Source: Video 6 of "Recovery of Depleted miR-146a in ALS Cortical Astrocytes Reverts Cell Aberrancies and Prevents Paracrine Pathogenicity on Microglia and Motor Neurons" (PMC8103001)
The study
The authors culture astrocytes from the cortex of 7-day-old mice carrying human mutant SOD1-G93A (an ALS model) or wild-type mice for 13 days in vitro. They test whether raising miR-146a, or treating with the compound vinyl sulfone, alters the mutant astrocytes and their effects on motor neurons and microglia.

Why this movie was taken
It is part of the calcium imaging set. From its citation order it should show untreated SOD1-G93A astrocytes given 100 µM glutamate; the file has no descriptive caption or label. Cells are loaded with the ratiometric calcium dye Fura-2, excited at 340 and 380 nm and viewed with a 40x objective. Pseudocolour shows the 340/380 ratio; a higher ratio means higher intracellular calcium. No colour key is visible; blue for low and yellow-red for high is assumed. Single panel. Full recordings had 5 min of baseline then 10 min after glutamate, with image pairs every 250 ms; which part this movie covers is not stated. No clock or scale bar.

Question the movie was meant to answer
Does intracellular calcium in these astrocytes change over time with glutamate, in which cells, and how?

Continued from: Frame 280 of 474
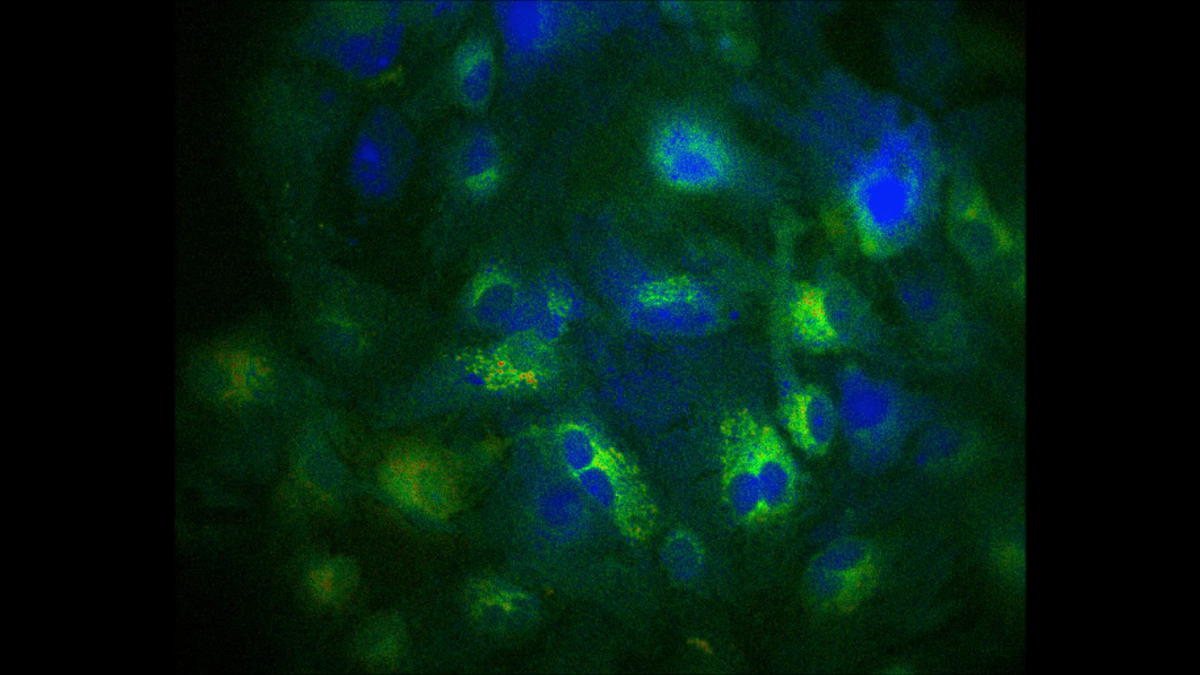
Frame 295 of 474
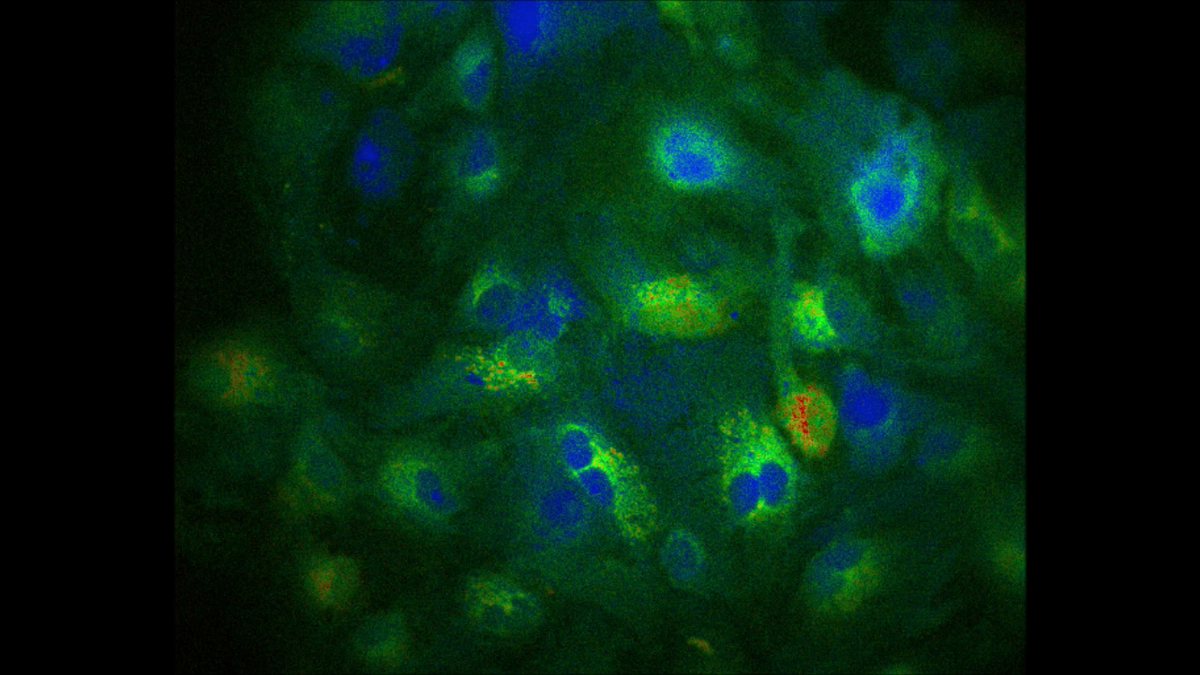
The central flat astrocyte and its neighbour with the thin process fire together again, as at frame 115. Both ratios rise through nucleus and cytoplasm, so these are cytosolic transients, probably IP3-driven release from refilled ER stores. Their repeated pairing makes local coupling by gap junctions or ATP more likely, although which fired first is not resolved. This time the broad sheet toward the binucleate cell stays low, so it is probably a separate flat cell rather than the central cell's own cytoplasm. The binucleate cell's nuclei stay low, and without the sheet its facing side stays low too, as overlap at 115 predicts.

The larger strongly loaded astrocyte, raised only along one edge at frame 280, now rises across its lamella and more weakly over its nucleus, while the patch beside that edge has faded. This favours an edge-started wave that may have come from the patch, but the intermediate steps are missing.

The repeatedly spiking far-side cell and its extension clear their calcium. Its diffuse neighbour's nucleus is still low, so any coupling there seems unreliable, unless a brief rise was missed. Much of the layer stays steady, so this is still group turnover rather than a shared glutamate response.

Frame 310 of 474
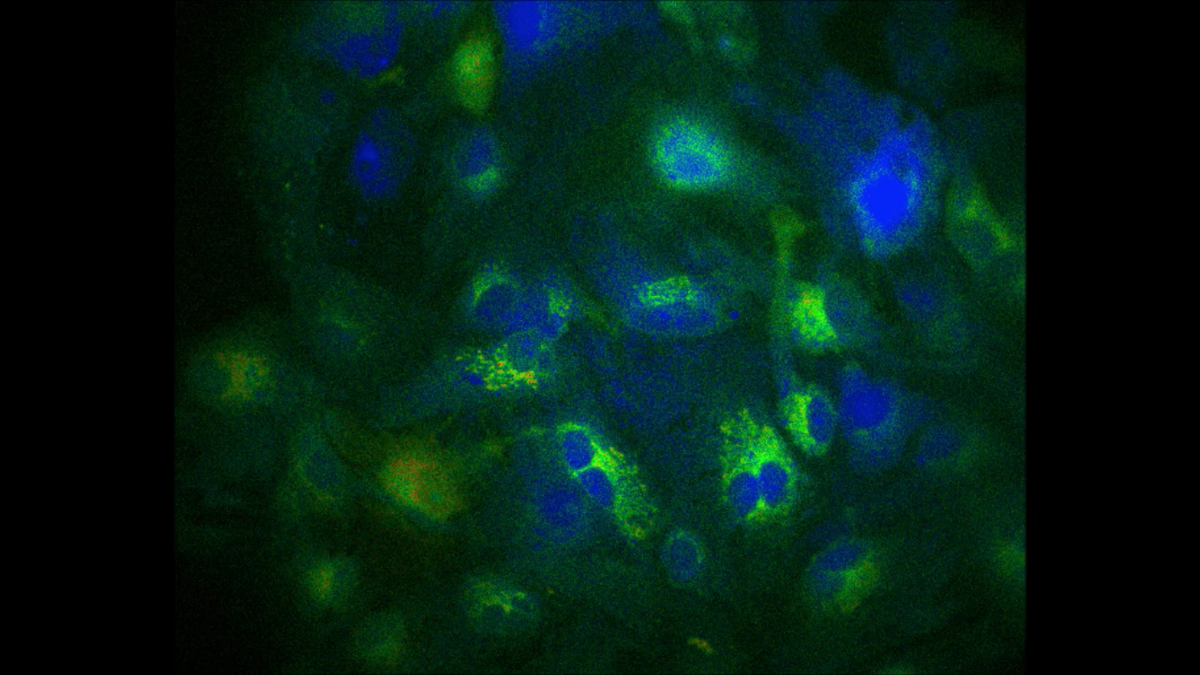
The central flat astrocyte and its neighbour with the thin process end their shared transient, and both nuclei are low again. Joint firing followed by joint clearance adds modest support for local coupling. The larger strongly loaded astrocyte also clears its lamella and nucleus, probably through ER and plasma-membrane pumping.

The thin process now has its highest ratio at the far end, although its attached cell body has recovered. This could be a late outward wave, but similar far-end rises at frames 160 and 220 make a local signal plausible too.

Meanwhile, the far-side cell spikes again, nucleus and extension included, and one small cell near the layer's margin rises throughout. The compact strongly loaded astrocyte rises modestly over its nucleus as its larger counterpart falls, supporting weak activity of its own.

Everything switches between frames 307 and 310 after almost unchanged images, so order and clearance speed are lost. Group turnover still shows no layer-wide response attributable to glutamate.

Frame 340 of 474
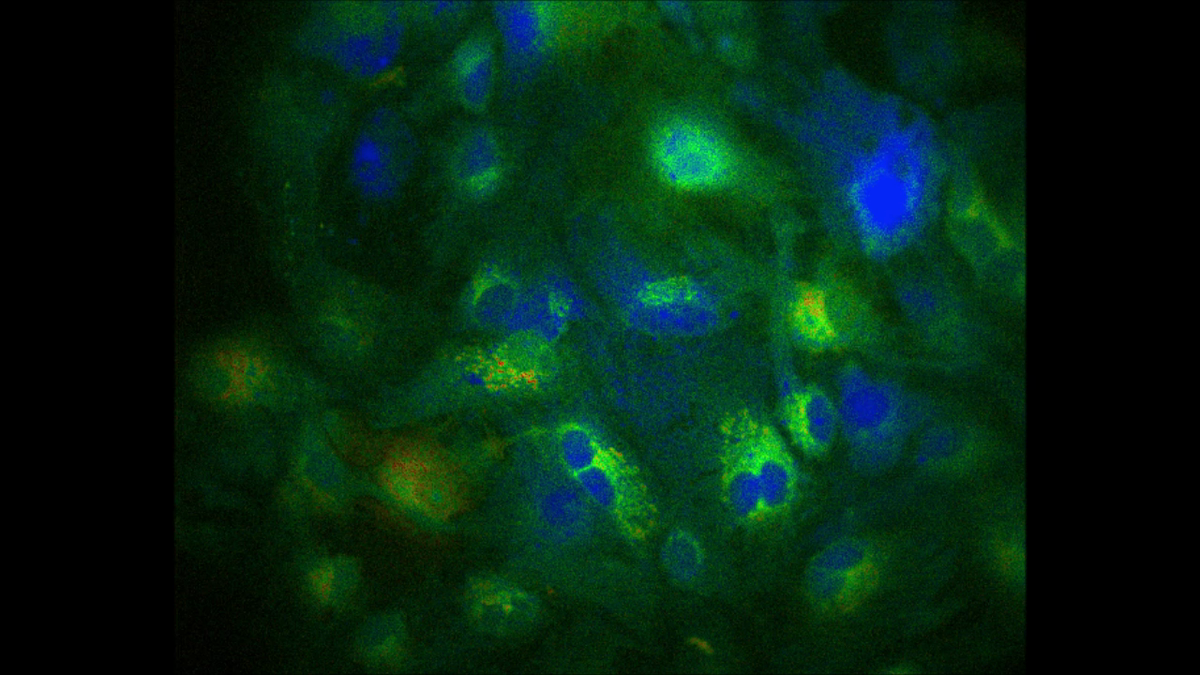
The compact strongly loaded astrocyte now fires a clear cell-wide calcium transient. Its modest rise at frame 310 fades by 325, then by 340 the ratio climbs over its nucleus and across a broad surrounding sheet, probably its lamella. The cell across the thin process rises too, this time with its nucleus, so it has a response of its own rather than only overlap. The sheet of the large marginal cell also rises while its nucleus stays low, which could be an early or local rise in that cell or an overlapping one. IP3-driven ER release remains the likely source.

The far-side cell clears by 325 and spikes again by 340, its usual every-second-image pattern, while the cell overlapping the granular one rises again. Near the margin, one small astrocyte clears as its neighbour rises by 325, and that neighbour has recovered by 340. This could be a signal handed on by gap junctions or ATP, or independent spikes. The process's far end also clears.

The slight rise across the rest of the field at 340 also reaches the dimmest margins, so it probably does not report calcium in the cells. Many nuclei stay low, and glutamate's role remains unproven.

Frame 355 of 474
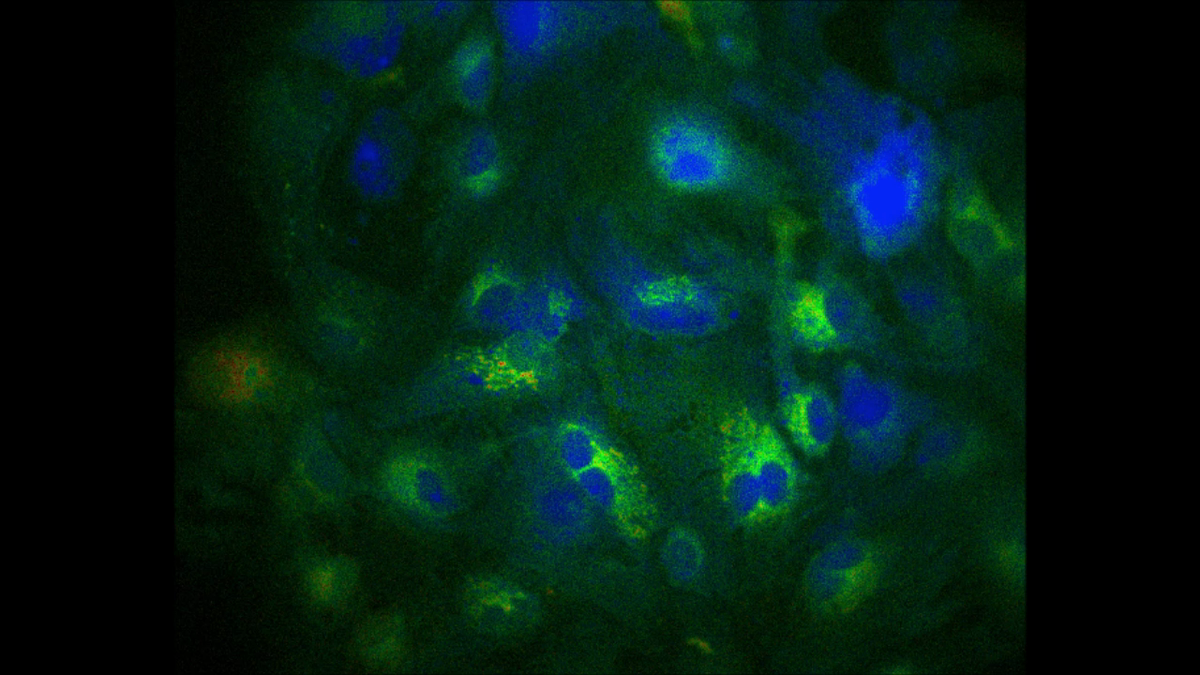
The group of astrocytes active at frame 340 recovers almost together. The compact strongly loaded cell clears calcium from its nucleus and surrounding sheet, and the cell across the thin process, the marginal sheet, the repeatedly spiking far-side cell and the one overlapping the granular cell all fall too. The nuclei of the compact cell, the cell across the process and the far-side cell again read low, so these were transients rather than a plateau, probably ended by pumping into the ER and out of the cell.

The thin process rises again at its far end while its attached cell body stays low. This is the fourth such rise, which favours a local signalling site. The broad sheet between the central flat cell and the binucleate cell also rises, within sharp borders and without either cell's nuclei. Since it stayed low when the central cell fired at 295, it is probably another cell's lamella.

A cell at the far edge of the layer rises throughout its territory, as it did at 220, and so does a narrow cell at the margin. The switch comes in one step, so its order is unresolved. Activity remains patchy, with no sustained rise attributable to glutamate.

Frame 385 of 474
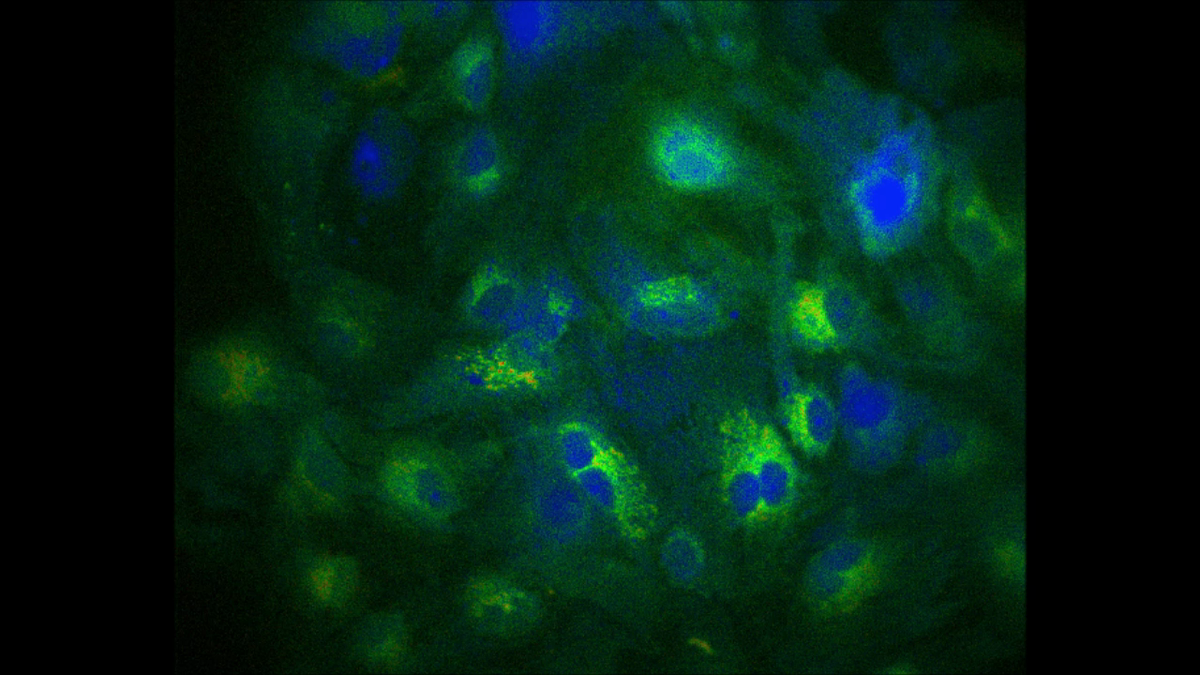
The astrocytes around the thin process produce the strongest cluster of calcium spikes in recent frames. By frame 370 the process's cell body, the cell across it and the binucleate cell are high, nuclei included, and the central flat cell rises more moderately. Away from them, the two small neighbouring cells also spike together again. By 385 these nuclei are low or nearly so, which fits brief ER release followed by pumping. The far-side cell, which has spiked at every second image since 130, misses its turn at 370.

The process's far end was high first and falls as its cell body rises. An inward-travelling signal is therefore possible, but so are independent spikes. The broad sheet was also raised first; it is still partly raised at 370 and clears by 385, so a signal passing from it to its neighbours is possible too.

The larger strongly loaded astrocyte repeats its earlier pattern, with a strong rise at one edge and then a mild rise across the lamella. This strengthens the edge-started wave reading. The compact one rises gently by 370 and stays mildly raised at 385.

Firing order within the cluster is lost between images, and glutamate's role remains unproven.

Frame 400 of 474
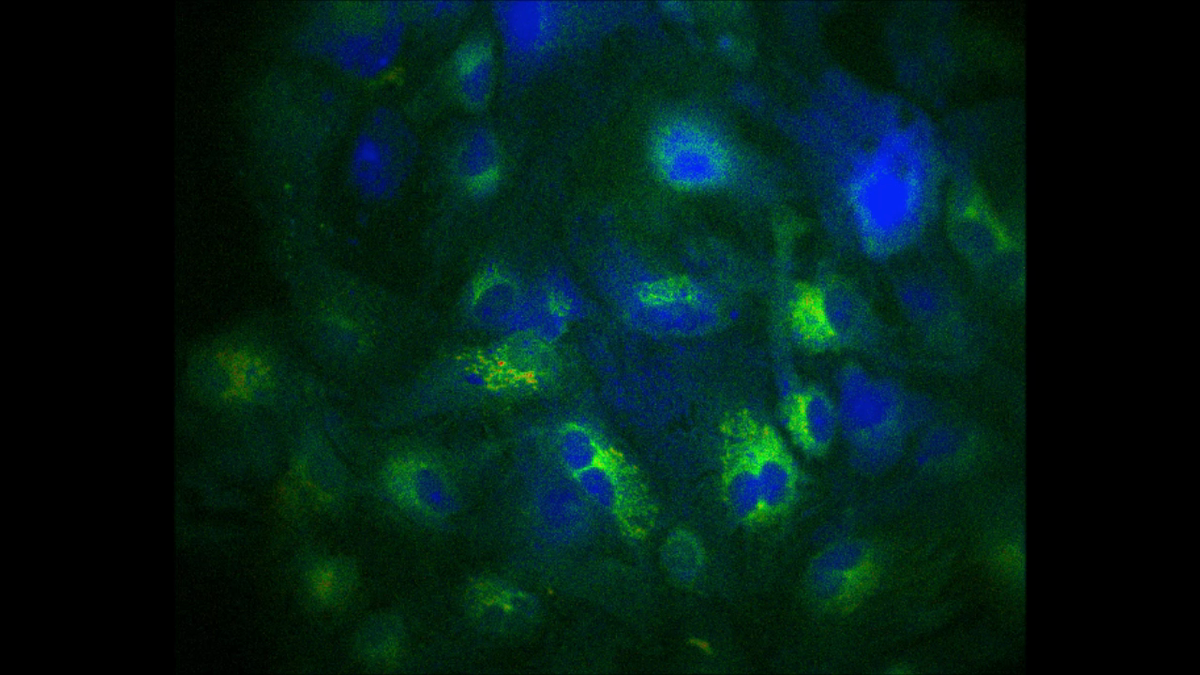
Both strongly loaded astrocytes clear their calcium, ending the rises noted at frame 385. The compact cell's ratio falls most clearly over its nucleus, while its perinuclear cytoplasm stays somewhat higher, either still recovering or carrying signal from trapped dye. The larger cell loses its mild rise across the lamella, as expected once release stops and pumps dominate. The two cells moved oppositely at frame 310, so falling together here is weak evidence for coupling. The central flat cell also finishes recovering. The far-side cell stays quiet, its nucleus low as it has been since 355, so the rhythm it kept from 130 to 340 has stopped, at least for now.

As these recover, two others rise mildly: the cell overlapping the granular one, and a small cell between the paired-nuclei and binucleate cells. Apart from these, this is one of the quietest images of the movie.

The change comes in a single step, so decay rates are unreadable. Return toward low ratios argues against a glutamate-driven plateau in these cells, though not against glutamate-driven oscillations.

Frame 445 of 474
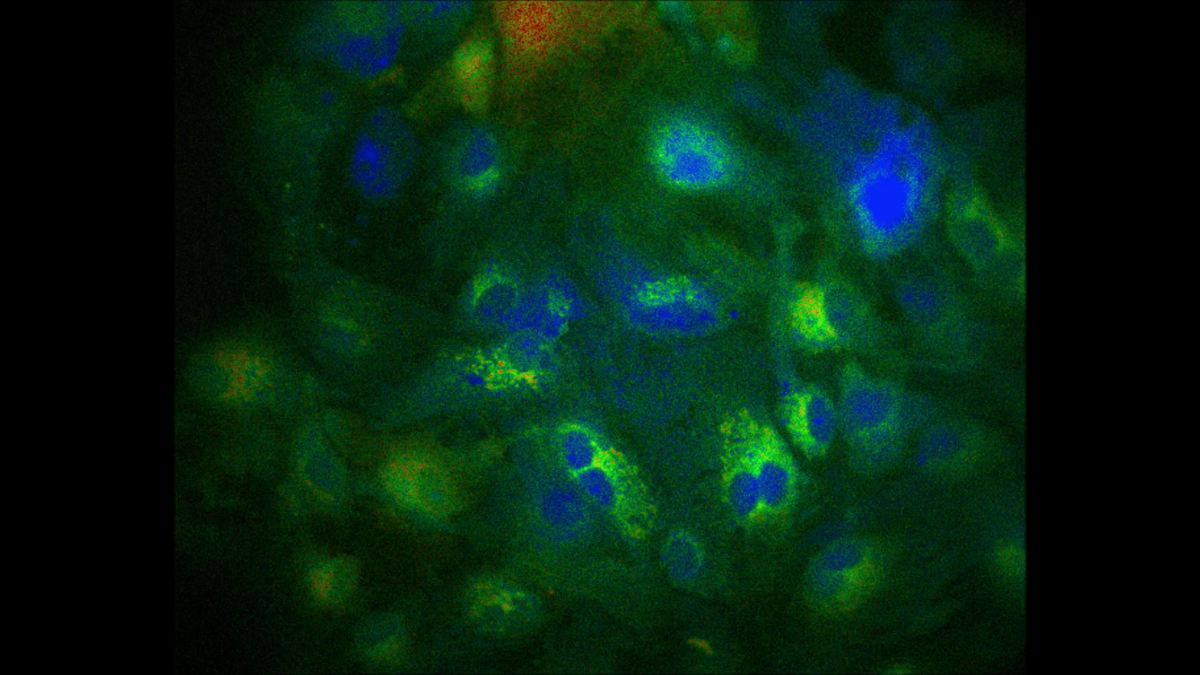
The large astrocyte at the layer's margin fires twice in this interval, the second time with the strongest rise it has shown. It rises moderately through nucleus and sheet by 415, clears by 430, then rises far more strongly at 445, joined by the small cell beside it. The far-side cell, silent since 355, rises weakly at 415, clears, and spikes again at 445. This fits IP3-driven ER release with pumping and store refilling between spikes.

Other cells take turns between these. At 415 a cell on the far side of the binucleate cell from the process rises and then fades. At 430 both nuclei of the binucleate cell rise, with the surrounding cytoplasm and a cell at the layer's edge, and all have recovered by 445. The other small neighbouring cell spikes alone at 430 and has recovered when its partner fires, so their coupling is not obligatory.

The weak rise across the whole field at 445 also reaches the dimmest margins and matches shifts at 265, 295 and 340, so it is probably not a shared cell response. Above it, a few cells beside the thin process still rise weakly. Central and paired nuclei stay low, so a glutamate-driven onset is not supported.

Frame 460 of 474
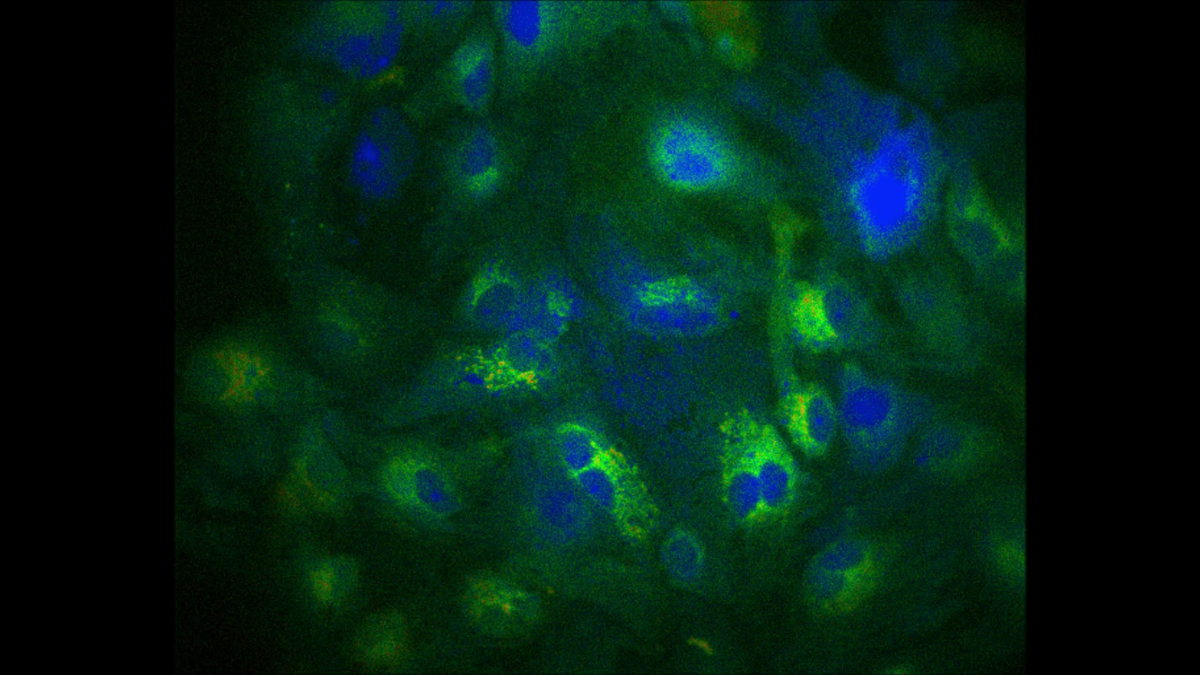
The spikes seen at frame 445 prove transient. The large marginal astrocyte, the small cell beside it and the repeatedly spiking far-side cell all clear their calcium, each nucleus again low, presumably as ER and plasma-membrane pumps outpace release; part of the marginal cell's sheet remains slightly raised. The cells beside the thin process also lose their weak rises. The ratio falls slightly across the whole field too, including its dimmest margins, so that part probably says nothing about the cells. Nothing here supports a sustained plateau.

Calcium now rises along most of the thin process, strongest at its far end, while its cell body's nucleus stays low; this again favours a local signal. Two cells beyond it and the small cell below the far-side group also rise, and a cell at the margin raised at 445 stays up, so activity has moved on rather than stopped. All of this appears in one step, so firing order and clearance speed remain hidden.

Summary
Astrocytes keep cytosolic calcium low with ER and plasma-membrane pumps. Receptor-driven IP3 can release ER calcium, and refilled stores allow repeated spikes.

Here several cells start raised and relax together, leaving a nearly quiet layer at frame 70. Three cells on the far side rise at 85, and the central flat cell fires with the process-bearing cell at 115. From then on, activity keeps passing between small groups. The far-side cell spikes repeatedly (85, 130, 160, 190, 220, 250, 280, 310, 340, 445, weakly at 415), with its nucleus low between spikes. Both strongly loaded cells take part: the larger at 130, 205, 280–295 and 370–385, and the compact one most clearly at 340. A large marginal cell rises at 145, 415 and most strongly at 445. The binucleate cell's nuclei rise at 205, 370 and 430. The largest share of the layer is raised at 370, in a cluster around the process, with 115, 205 and 445 nearly as broad. Granular perinuclear signal stays high throughout, probably from organelle-trapped dye. ER release and pumping fit these spikes but were not tested; neighbour coupling is possible.

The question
The movie answers this partly. Intracellular calcium clearly changes over time, as asynchronous and often repeated transients in many but not all cells, each cell on its own schedule. The far-side cell shows this best (high at 130 and 280, low at 355 and 460), with the larger strongly loaded cell, the process-bearing cell and the two small neighbours also recurring. I saw no layer-wide onset or sustained plateau; the weak rise across the whole field at 445 also reaches the dimmest margins and recurs at other times, so it is probably not cellular. Whether glutamate causes any of it is not answered: its addition is unmarked, the shared early decline could follow an unrecorded response, and no movie here is labelled as untreated or wild-type. A missing plateau does not exclude glutamate, because in cultured cortical astrocytes mGluR5 can drive either oscillations or a peak and plateau (PMC10886878). The movie holds 32 successive images, nearly all for 15 frames each, with unknown real spacing, so true frequency, kinetics and firing order are hidden.

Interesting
The far-side cell is high at every second image from 130 to 340, eight rises in a row, then falls silent until 415, while a small cell below it often rises in the images between. This looks like a regular oscillator that stopped. Sure of the pattern, unsure of the period, since faster spikes could be missed between images. The full 250 ms recording would give the period; IP3-receptor or store-entry block would test the mechanism.

The thin process rises at its far end at 160, 220, 310, 355 and 460, often while its cell body's nucleus stays low. It may hold a local signalling site. Moderately sure; an overlapping cell is possible. Confocal imaging of sparsely labelled cells, with local glutamate or ATP puffs, would test this.

The larger strongly loaded astrocyte rises first along one edge and then across its lamella (280 to 295, repeated from 370 to 385). An adjacent cell or edge receptors may trigger an inward wave. Fairly unsure, because intermediate images are missing and at 130 and 205 edge and lamella rise in the same image. Fast imaging of that edge, with purinergic block, would show it.

The central flat cell and its process-bearing neighbour rise together at 115, 295 and 370, whereas the two small neighbours sometimes fire together (160, 205, 265, 370) and sometimes separately (310–325, 430–445). Coupling may be selective or variable. Moderately sure of the pattern, not its cause. Gap-junction blockers, ATP-receptor antagonists and comparison with shuffled spike times would separate coupling from coincidence.

